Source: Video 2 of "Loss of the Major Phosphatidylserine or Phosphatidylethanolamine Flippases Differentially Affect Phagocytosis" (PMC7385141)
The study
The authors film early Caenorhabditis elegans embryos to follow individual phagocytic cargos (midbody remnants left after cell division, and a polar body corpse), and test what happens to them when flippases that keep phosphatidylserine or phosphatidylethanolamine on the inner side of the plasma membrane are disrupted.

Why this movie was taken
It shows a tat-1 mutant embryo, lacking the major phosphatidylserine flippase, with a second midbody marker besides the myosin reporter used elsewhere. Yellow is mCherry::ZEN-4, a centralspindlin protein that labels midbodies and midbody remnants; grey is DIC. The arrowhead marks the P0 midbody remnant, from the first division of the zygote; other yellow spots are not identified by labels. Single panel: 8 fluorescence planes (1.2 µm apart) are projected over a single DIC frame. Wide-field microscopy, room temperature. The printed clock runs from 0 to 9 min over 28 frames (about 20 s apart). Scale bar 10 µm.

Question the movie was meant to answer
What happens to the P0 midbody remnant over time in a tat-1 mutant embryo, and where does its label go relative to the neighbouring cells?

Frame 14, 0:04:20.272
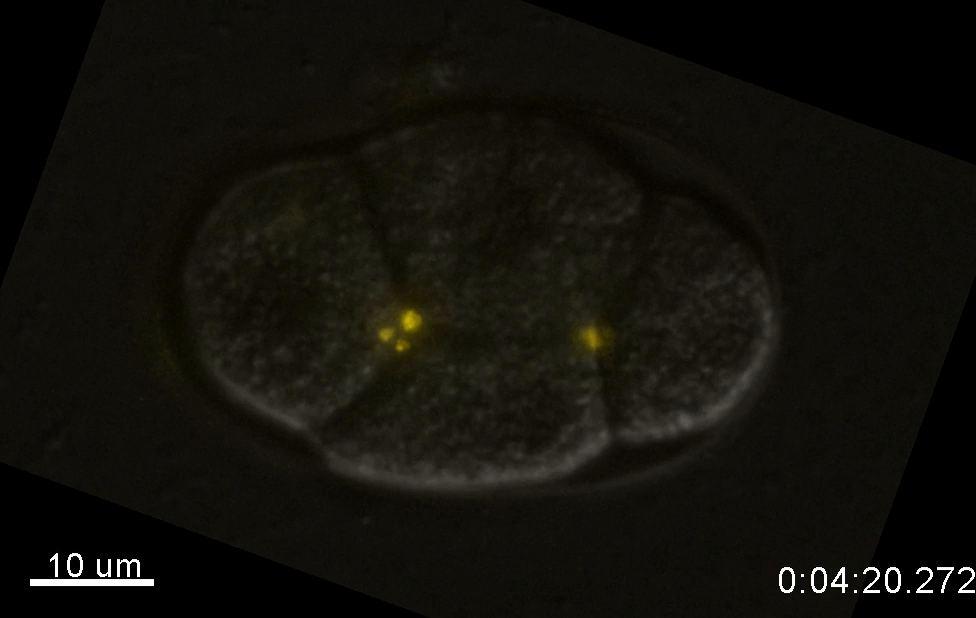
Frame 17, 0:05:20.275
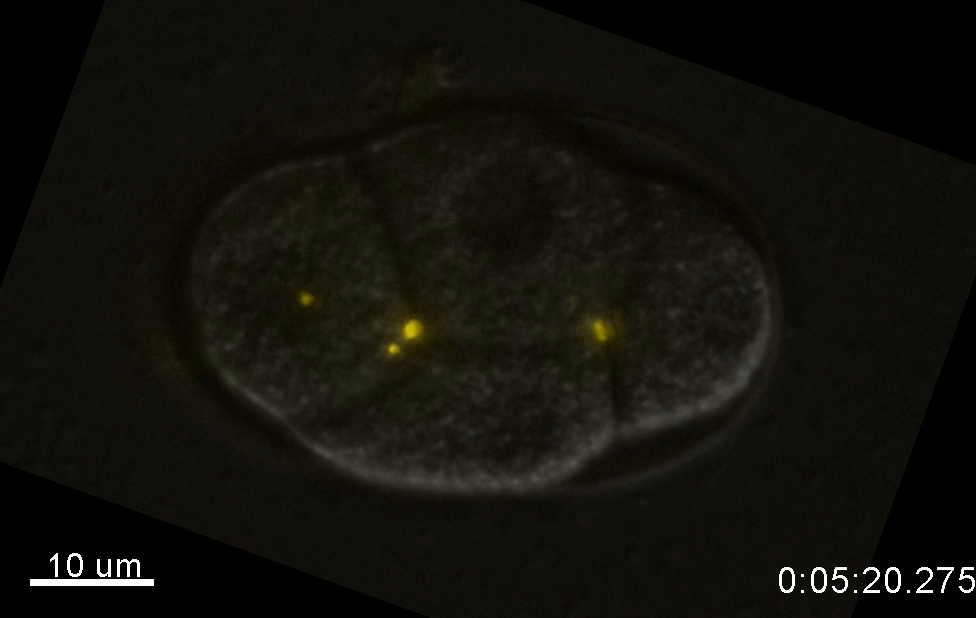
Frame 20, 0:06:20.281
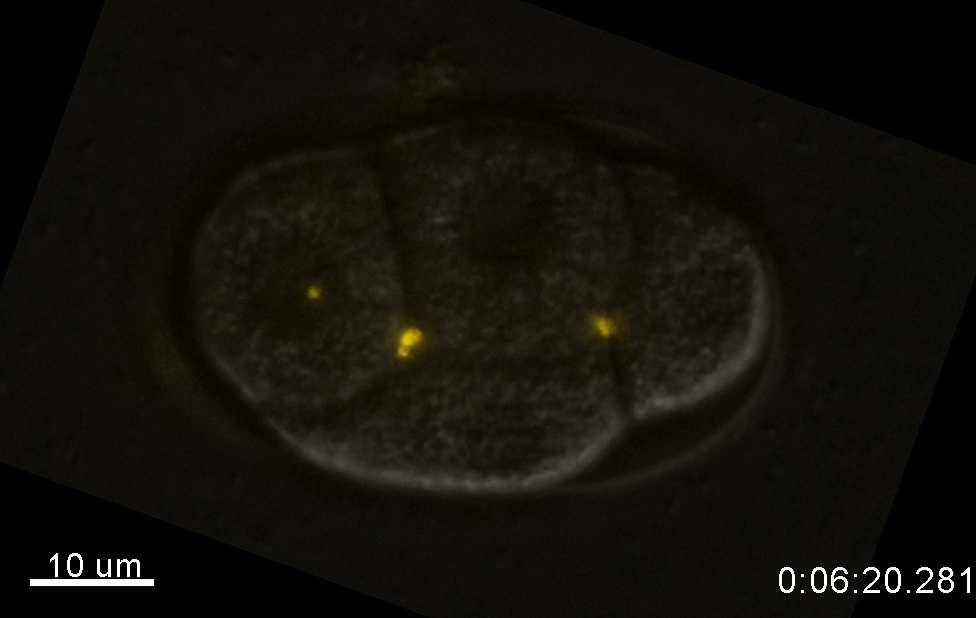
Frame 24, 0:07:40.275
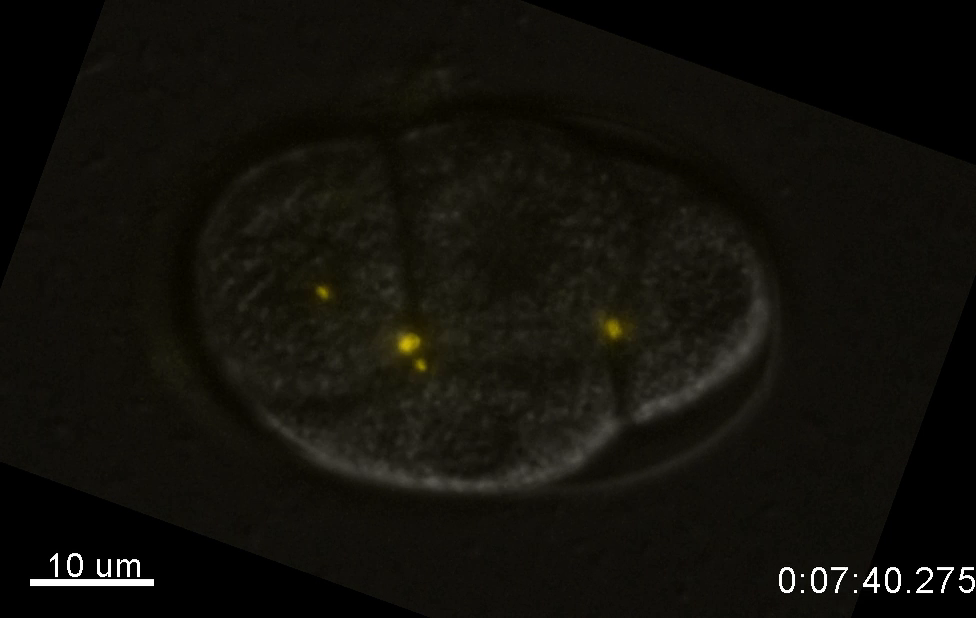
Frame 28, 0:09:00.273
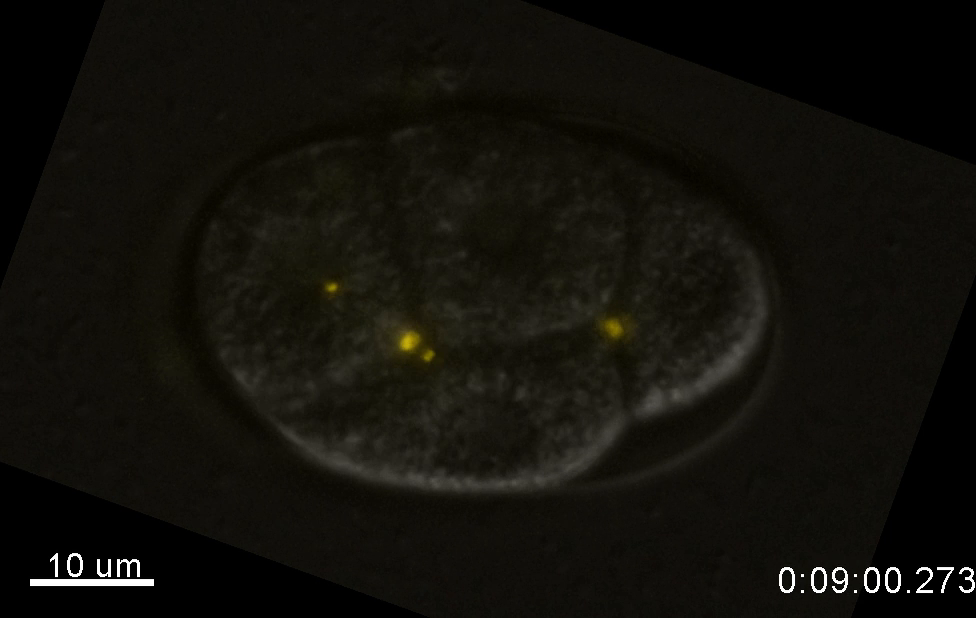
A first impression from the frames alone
The leftover P0 fragment crosses the EMS corner against the rotation of the cell boundary. Seen: at frame 17 the fragment lies at the ABa–EMS contact beside the AB midbody. By frames 22–23 it has swung to the EMS side, and at frame 28 it lies near the ABp–EMS boundary, about a quarter turn around a nearly still AB midbody. Over the same stretch the ABa–EMS boundary keeps tilting the opposite way as EMS extends under ABa. Inference: a fragment riding in the ABa–EMS cleft should follow that boundary, so it has probably left the cleft. A shallow vesicle in EMS explains this better than passive drag. This is indirect evidence for EMS uptake that does not rely on the fragment moving deep. It could still have slipped between contacts above or below the DIC plane.

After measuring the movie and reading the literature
Leftover midbody piece swings around the EMS corner
In one worm embryo, the second piece of leftover cell-division debris swings about a quarter turn around a neighbouring midbody while the nearby cell border tilts the other way; the authors say a second cell also eats the debris, but in this movie the piece is never seen clearly away from the cell borders.

The test that would settle this finding cannot be run on the video: there is one DIC plane, eight projected fluorescence planes and no membrane or actin channel. The closest substitute came out against a clear uptake, so I keep the observation and narrow the inference.

When the P0 midbody remnant breaks up, one piece moves into ABa at frame 15 and the other stays beside the AB midbody. That second piece (1 fragment, 1 embryo) does swing. Its direction from the AB midbody is 107-112° in frames 13-16, 134° in the outlying frame 17, 99° in frame 22, 62° in frame 23 and 34° in frame 28. The ABa-EMS boundary turns the other way, 111° to 137° by frame 27. A similar rotation of the membrane-outlined boundary in Video 1, 120° to 150°, shows that the rotation is real and not a DIC effect.

So the piece leaves the ABa-EMS line. But the corner has another arm that the first reader's argument leaves out. In 6 of 6 frames from 23 to 28 the piece is inside the dark DIC contact band and only 0.7-1.4 µm from the ABp-EMS line. In Video 1, where uptake into EMS is plain after a bright actin burst, the piece is 2.4-4.4 µm from the nearest border in 5 of 5 frames. The tat-5 remnant, which is not eaten, rests on the ABp-EMS contact, so that position does not require engulfment. The rise in the piece's mobility from frame 17 (0.15 to 0.62 µm per step) is suggestive only: the first value rests on three steps, and Video 1's remnant moves about as much before uptake.

In favour of EMS uptake are the authors' own label for this movie, internalization by two cells, made with the z-stacks; the EMS bias in Fig. S2D; and the matching Video 1 event. I put shallow EMS uptake at about 55% and extracellular sliding through the corner at about 35%.

The paper and the group's 2016 paper already use departure from the plasma membrane to score uptake, and two-cell uptake is the paper's headline for this movie. Only the path of one fragment is undescribed, and what moves it is untested. It does not repeat as such: 0 of 1 other tat-1 movie shows a swing to the ABp-EMS contact. Interest is low. The z-stacks with the LifeAct::GFP channel of this strain would decide the case.

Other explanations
1) Still extracellular, sliding through the three-cell corner from the ABa-EMS to the ABp-EMS contact: about 35% (raised). For: it begins on one contact line and ends 0.08-0.7 µm from another; a tat-5 remnant sits stably on the ABp-EMS contact without uptake. Against: a 1.2 µm jump in 20 s and raised mobility, while the settled tat-5 remnant moves a median 0.20 µm per 18 s (other genotype and marker); the legend.
2) Inside ABa or ABp at another depth: about 8%. For: projected planes over one DIC plane; frame 17 lies 0.8 µm off the boundary on the ABa side. Against: EMS bias and no move into ABa or ABp cytoplasm in the projection.
3) The swing or boundary rotation is only projection or DIC-plane change: about 2%. Against: Video 1's LifeAct-outlined boundary rotates likewise, 120 to 150°.
4) Drift, spot swap, spliced frames: rejected.

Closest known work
PMC7385141 (opened; source and nearest): same event, two-cell uptake, EMS as the usual eater. Different: the swing is not described. PMC5087666 (passages opened): same departure-from-membrane criterion; midbodies released and phagocytosed; uneaten midbodies found on the outer embryo surface in ced-2, bec-1 and vps-34 mutants; no counter-rotating piece in the passages read. PMC7394549 (search opening only): chiral flows in early AB divisions, background. Green 2013, Ou 2014, Singh and Pohl 2014 and König 2017 are cited by the source but were not opened; searches 22, 25 and 26 did not return them. What is left as new: only the path of one fragment in one embryo.

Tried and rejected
Vertical DIC band profile for frames 15-22: invalid where the boundary is steep, so only 23-28 used. Straight-line border distances in Video 2 are approximate, because the borders curve near the corner. Mobility as an uptake test: confounded by pre-uptake movement in Video 1. Whole-frame registration: zeros, uninformative. Fig. S1A as a same-embryo view: piece spacing by eye looks larger than in Video 2, so not used. Video 4 as a clean negative control: remnant on a different contact, other gene and marker.

